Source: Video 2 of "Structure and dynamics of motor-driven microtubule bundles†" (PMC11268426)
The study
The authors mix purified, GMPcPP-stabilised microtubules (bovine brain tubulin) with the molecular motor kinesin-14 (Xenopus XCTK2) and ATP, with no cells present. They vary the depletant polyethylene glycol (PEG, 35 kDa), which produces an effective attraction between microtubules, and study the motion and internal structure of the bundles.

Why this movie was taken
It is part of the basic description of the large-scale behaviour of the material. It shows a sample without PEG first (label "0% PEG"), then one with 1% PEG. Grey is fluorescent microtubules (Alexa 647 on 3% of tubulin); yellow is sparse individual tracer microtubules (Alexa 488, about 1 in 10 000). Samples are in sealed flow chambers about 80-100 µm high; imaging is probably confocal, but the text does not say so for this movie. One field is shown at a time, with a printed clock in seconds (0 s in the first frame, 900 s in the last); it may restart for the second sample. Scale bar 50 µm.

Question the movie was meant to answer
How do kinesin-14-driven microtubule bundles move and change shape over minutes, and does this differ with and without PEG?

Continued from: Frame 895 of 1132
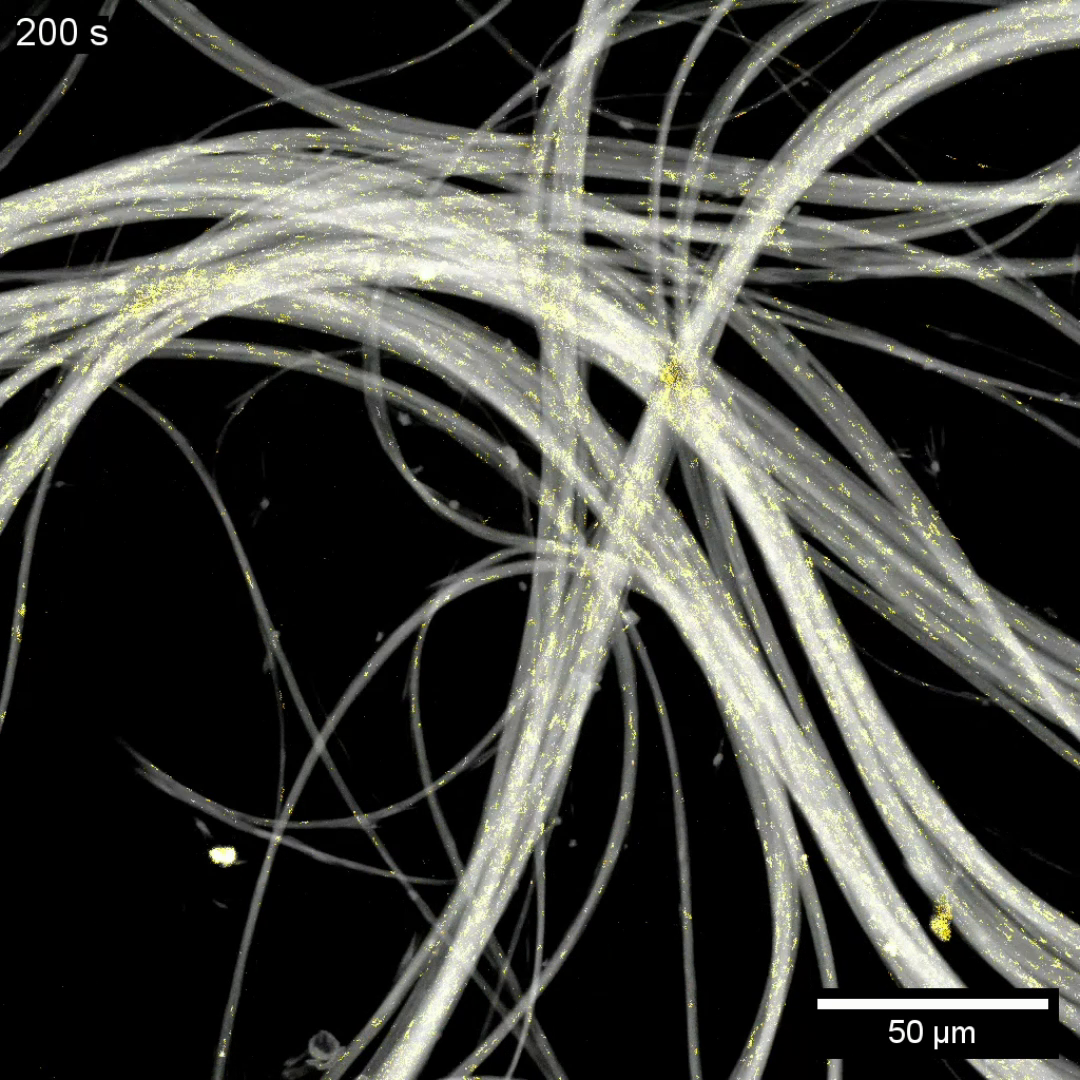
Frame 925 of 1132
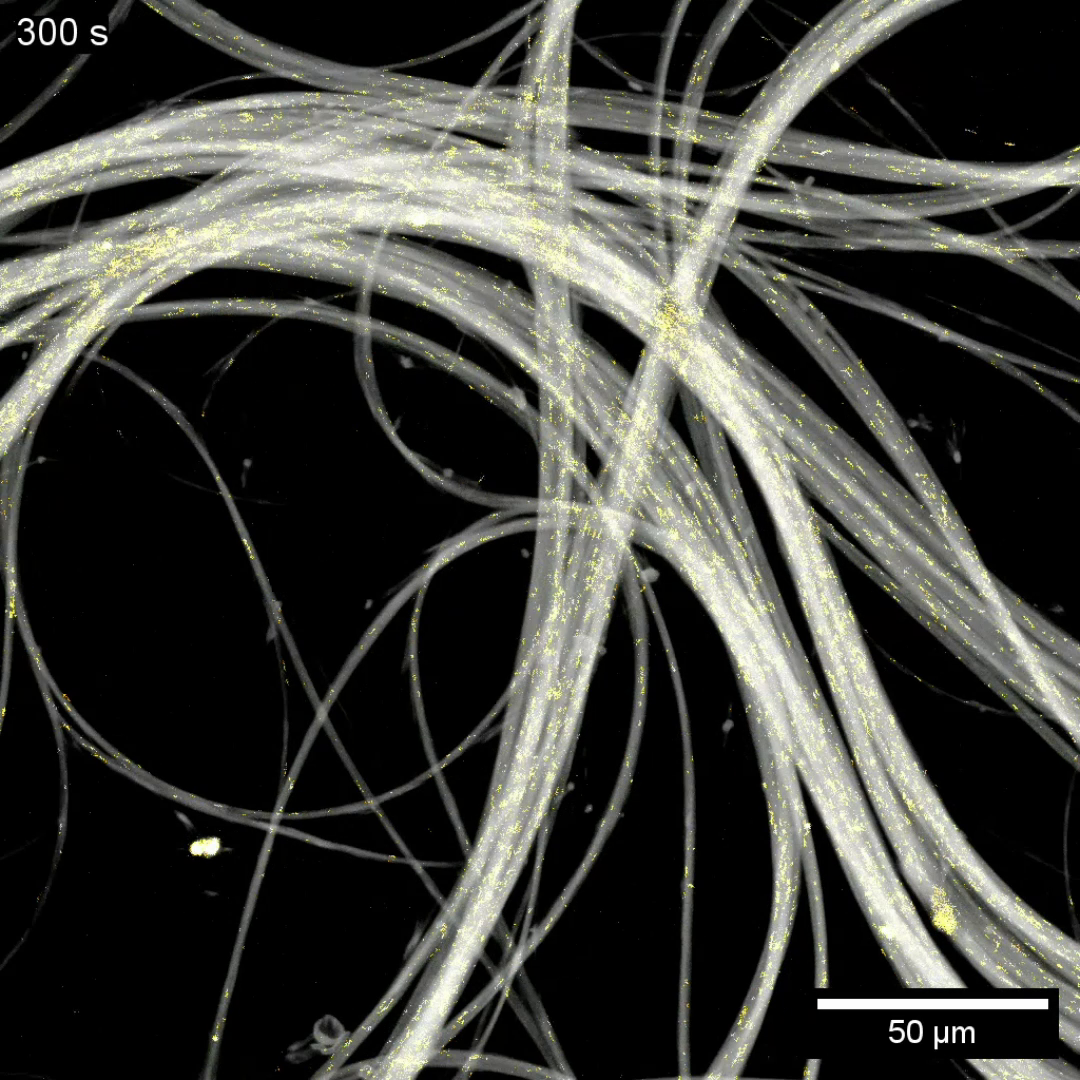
Kinesin-14 keeps bowing the 1% PEG network outward with little slowing. The arch and the tracer crowd at its crossing rise about 12–13 µm in 100 s, the cables below the crossing about 7–8 µm, and the lower-right cable only 1–2 µm. A bright spot on the arch and the tracer crowd stay about 60 µm apart, so this stretch is carried without measurable extension.

The added length shows up instead in the diagonal cable. Movement along its axis again falls smoothly from about 12 µm near the crossing to 4 µm near the foot, lengthening it by roughly 3–7%. Sliding along the cable's whole length would give such a graded stretch, though pulling at its upper end could contribute.

The thin strands that ended in open solution now continue about 40 µm farther and curve up alongside the arch's outer leg, forming a large loop. That is too far and too fast for the sliding seen here, so the missing segment probably moved into the imaged depth. This favours depth over the lengthening suggested earlier.

The tracer crowd is also less dense. Sliding could disperse it, but a depth change could do the same.

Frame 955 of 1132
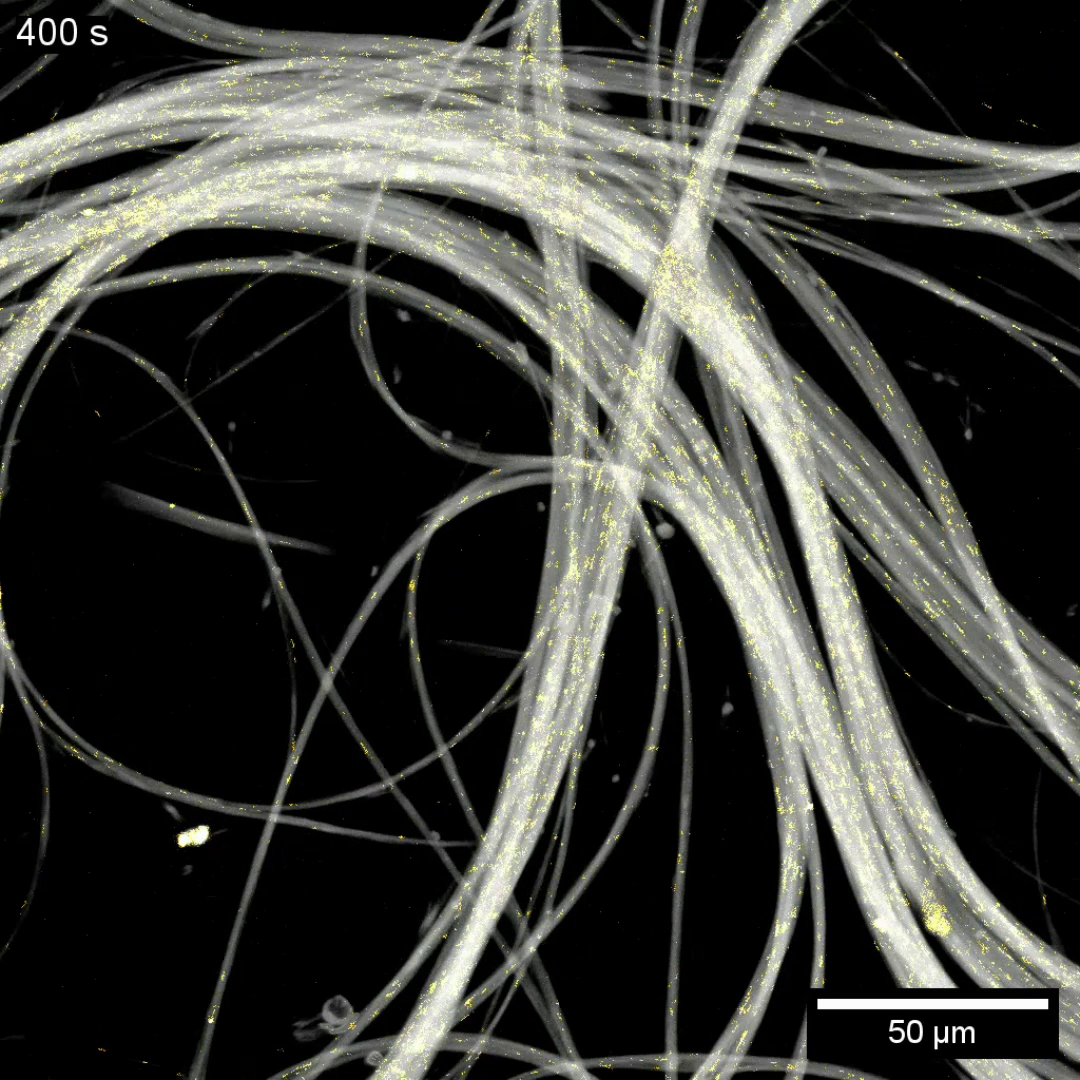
Kinesin-14 keeps bowing the 1% PEG network outward, but the movement is now easing. A bright spot on the arch rises about 10 µm in 100 s and the tracer crowd at the crossing about 10 µm, roughly 6 µm per minute, against about 12 µm in the interval before. The diagonal cable's stretching eases with it, to about 3%. Resistance from the bent network is a likely reason; declining motor activity or weaker outside pulling is possible.

The bright spot and crowd separate from about 60 to 62–63 µm. Antiparallel sliding would produce it, but the crowd is spreading along the arch, so its position is less certain.

The lower crossing rises about 9 µm while the lower-right tracer clump shifts only about 2 µm, so bending around slower regions continues. A blurred, roughly 50 µm bundle segment appears in the open solution with no visible precursor, so it probably entered the imaged depth.

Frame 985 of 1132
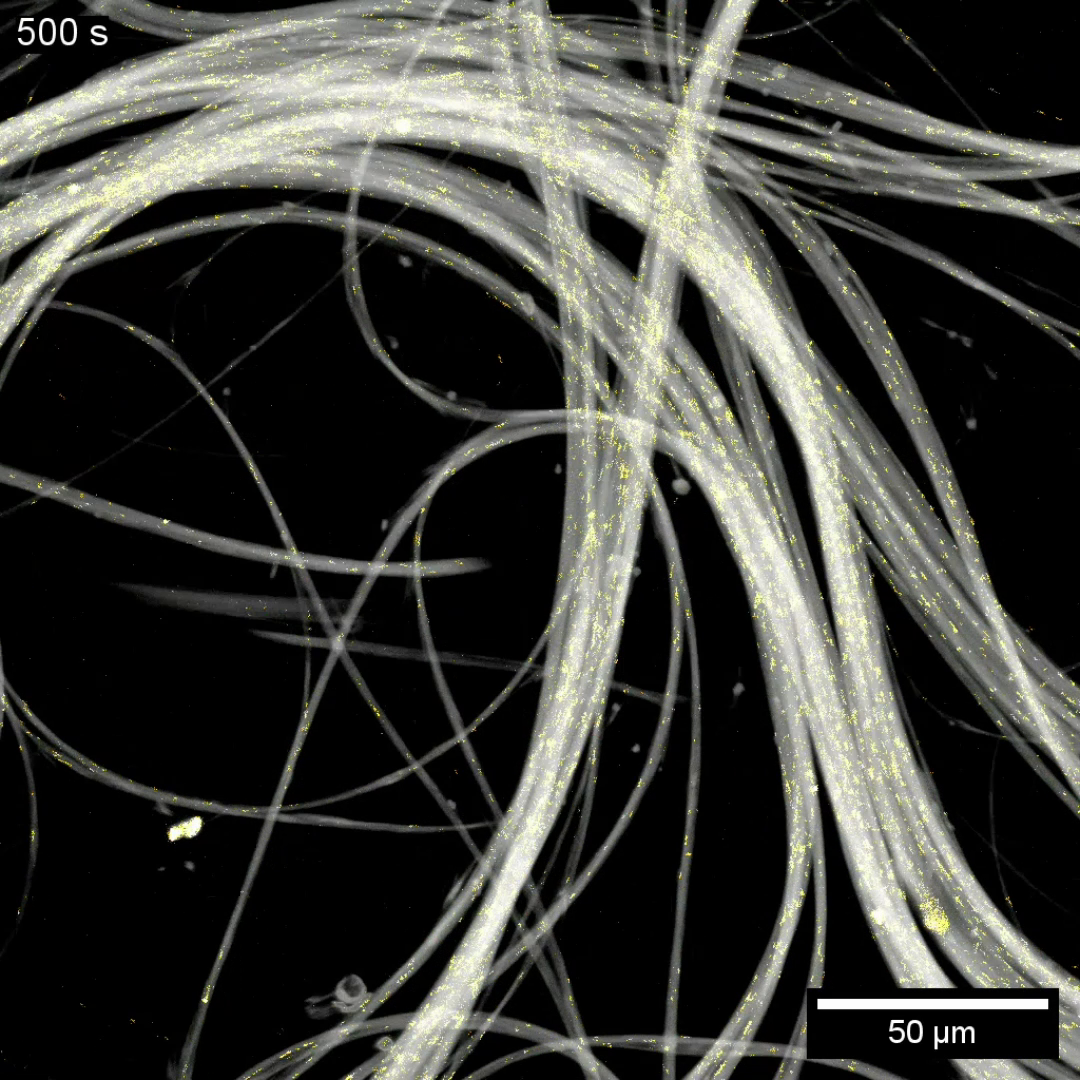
Kinesin-14 continues to bow the 1% PEG network outward, and the easing I described has not continued. In 100 s the bright spot on the arch rises about 10 µm, the tracer crowd about 10–12 µm and the lower crossing about 10 µm, roughly 6–7 µm per minute, while the lower-right tracer clump stays essentially still. The spot and crowd remain about 63 µm apart, so this stretch again bends or is carried without measurable extension, while the steep diagonal cable still lengthens by about 2–3%. That cable also swings more upright, its upper part shifting sideways by more than the rise alone would give, so stress also rotates crossing bundles.

The blurred segment sharpens into a bundle more than 100 µm long. A tracer spot on it moves only about 4 µm while visible length appears at both ends, so it is entering the imaged depth, not growing or sliding out. A thin strand below it lengthens to about 95 µm and another blurred segment appears, probably likewise. The network therefore seems to deform in three dimensions, perhaps by out-of-plane buckling.

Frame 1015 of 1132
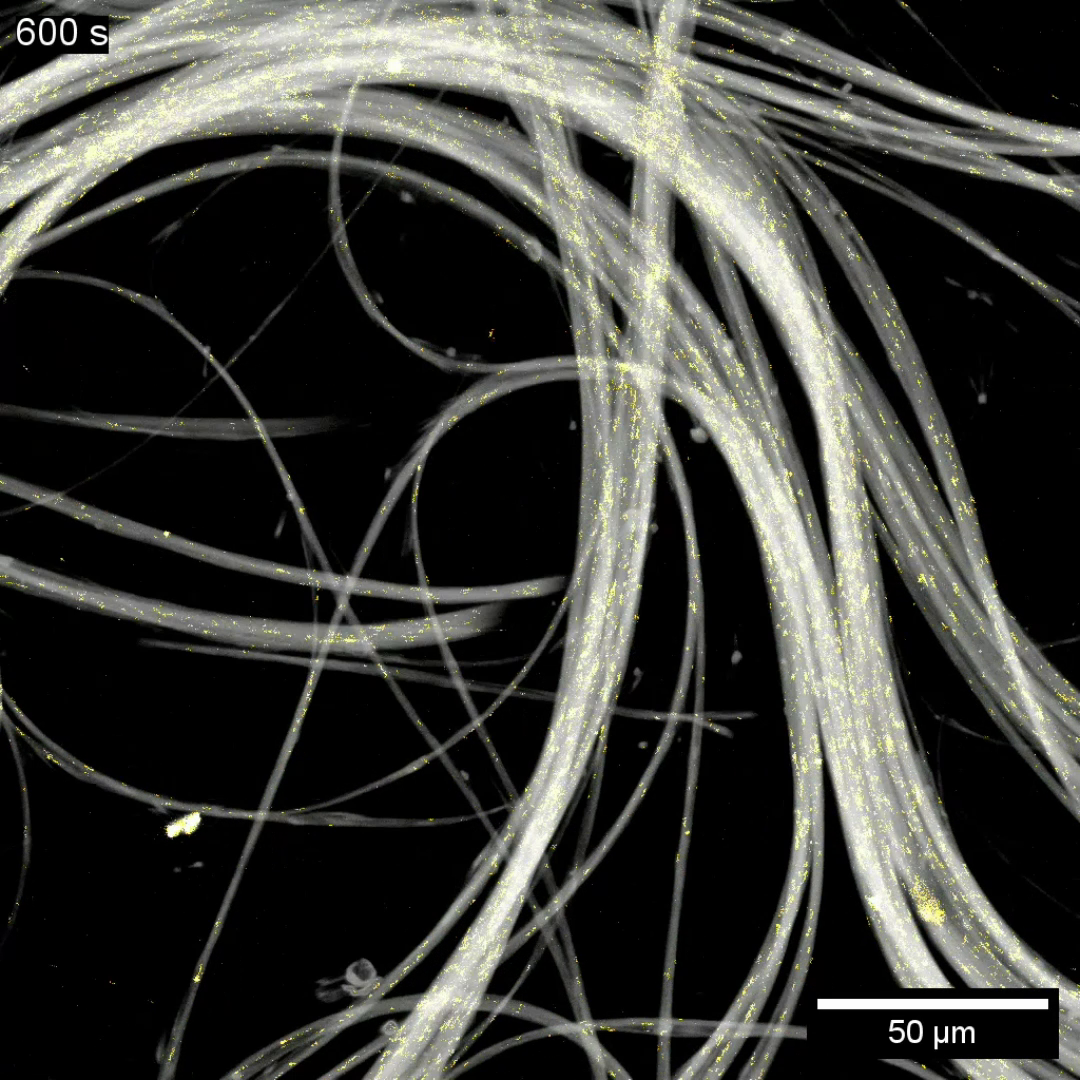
Kinesin-14 keeps bowing the 1% PEG network outward, and the pace has picked up again. In 100 s the bright spot on the arch rises about 13 µm (8 µm per minute) and the lower crossing about 11 µm, against only about 4 µm for the lower-right tracer clump. The diagonal cable's stretching picks up too, to about 5–6%: its tracers move about 12 µm along the axis near the lower crossing but 5–6 µm near its foot. The earlier easing was therefore a fluctuation, which argues against fading motors and suits stress that builds and releases unevenly.

The diagonal cable swings almost upright, its upper part shifting about 14 µm sideways, and its crossing with the arch shifts back along the arch. The cables are evidently not locked together here, so spacing between spot and crowd, which follows the crossing, was a poor measure of arch extension.

The blurred segment becomes a thick bundle reaching beyond the field, and a new one appears above it. The neighbouring blunt-ended bundle gains about 17 µm at its tip, yet its tracer spot moves under 3 µm, so more bundles are entering the imaged depth, supporting three-dimensional deformation.

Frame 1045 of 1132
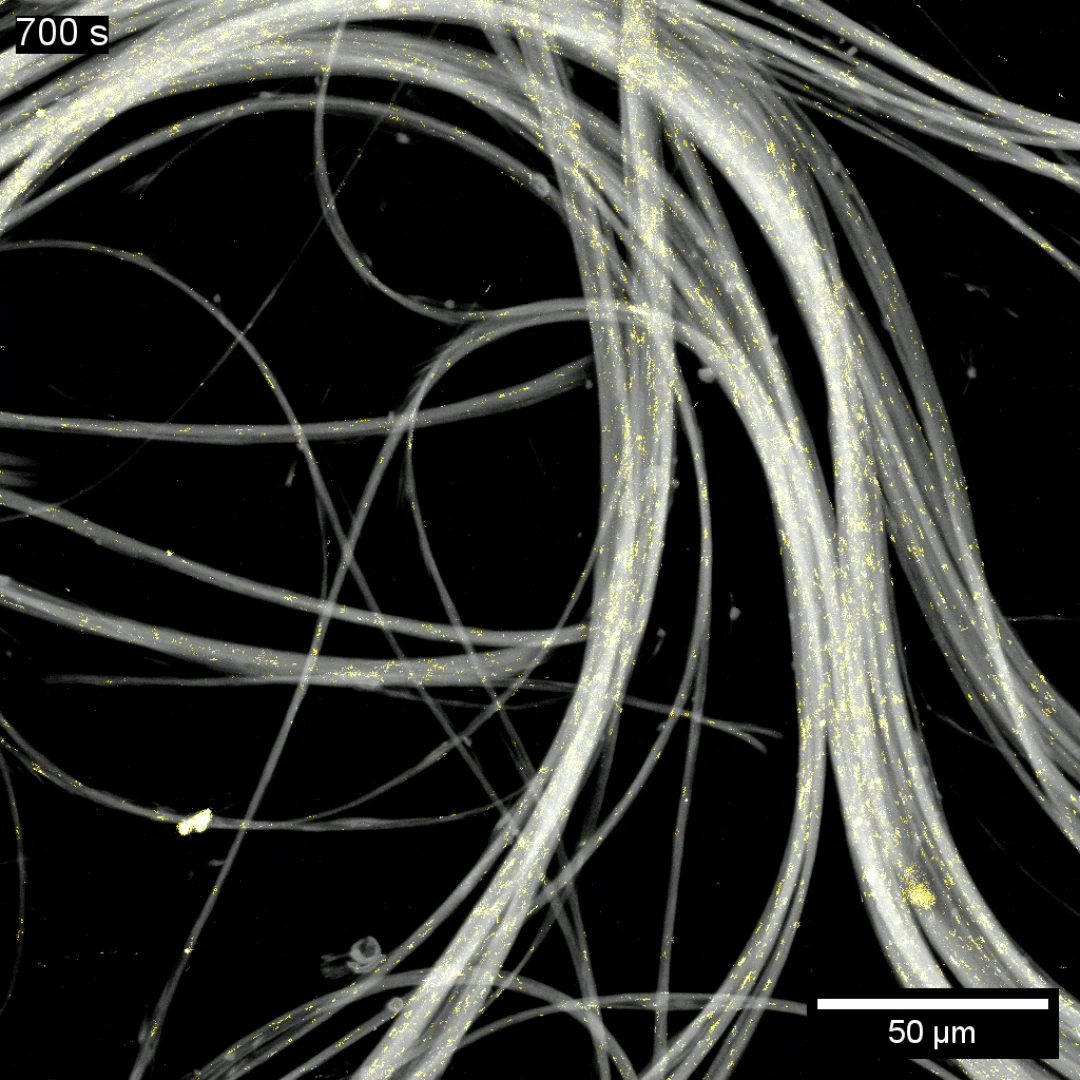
Kinesin-14 keeps bowing the 1% PEG network outward without slowing: in 100 s the bright spot on the arch rises about 14 µm (8 µm per minute) and the lower crossing about 13 µm, while the lower-right tracer clump moves only about 3 µm. Inside the arch, the two lower bundles swing about 8–9 µm the opposite way near their free ends. These opposed movements show a network being sheared and bent internally, although outside pulling or local flow could contribute.

The steep cable rotates past upright, its top shifting about 9 µm to one side while its middle bows slightly to the other. Its tracer crowd slips farther back along the arch, supporting the reading that these cables are not locked together despite PEG.

The uppermost blurred bundle gains about 50 µm of visible length, far faster than any sliding seen here, and another segment appears below it. Bundles are therefore probably still entering the imaged depth, as expected for three-dimensional buckling or tilting.

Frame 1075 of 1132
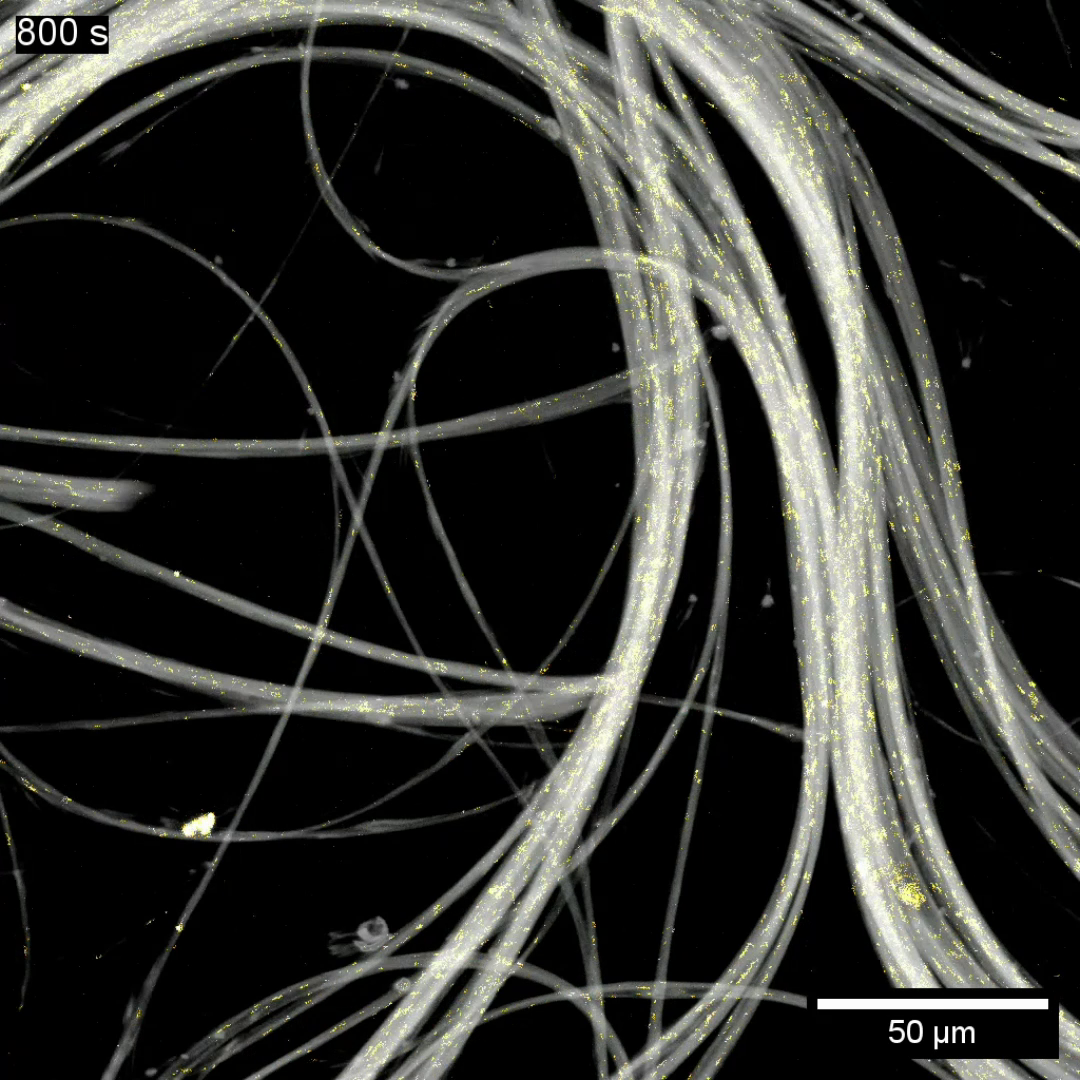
Kinesin-14 keeps bending the 1% PEG network, and its crossing cables now clearly deform against one another. In 100 s the lower crossing rises about 11 µm and the strand beneath the arch about 10 µm (6–7 µm per minute), while the lower-right tracer clump moves only about 1 µm. The bundles inside the arch again go the opposite way, sinking about 3–6 µm along their length and up to 11 µm where the lower pair meets the steep cable.

That cable now bows more strongly: its middle shifts about 7 µm to one side while its upper and lower parts shift the other way. Buckling under compression would produce this, although pulling by crossing bundles could too. Its lower leg opens into strands with a gap, so PEG still does not prevent splaying.

A blunt bundle gains about 25 µm of visible length beside the sinking ones, and the one above extends about 20 µm across the steep cable, probably by entering the imaged depth.

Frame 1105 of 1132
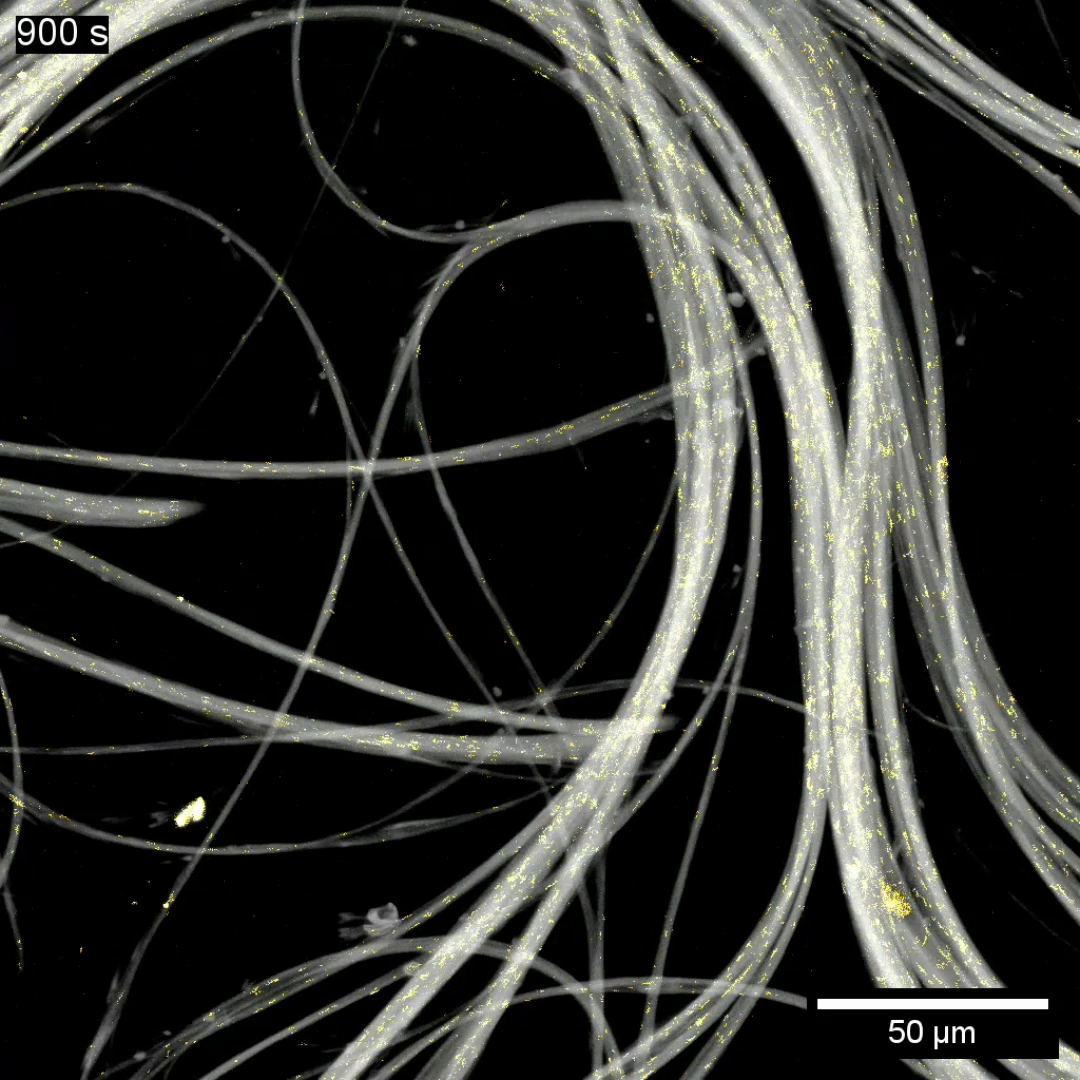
Kinesin-14 is still driving the 1% PEG network as the clock reaches 900 s, and the steep cable's bow grows. In 100 s its middle shifts about 9 µm while its foot hardly follows, and the strand beneath the arch rises about 10 µm (6 µm per minute). The bundles inside the arch sink about 5-8 µm, and the lower-right tracer clump moves 3-4 µm. This again fits buckling, though pulling from connected bundles could contribute. Small loose particles in open solution also drift about 5 µm with the rise, so moving bundles probably drag fluid, but flow alone cannot explain the opposed motions.

Two inner bundles now emerge beyond the steep cable, one by about 15 µm, so they cross it rather than end on it. A tracer spot on the other shifts only about 1 µm along its axis, favouring depth change over sliding. The steep cable's lower leg splits wider: depletion attraction and motor crosslinks together do not stop splaying.

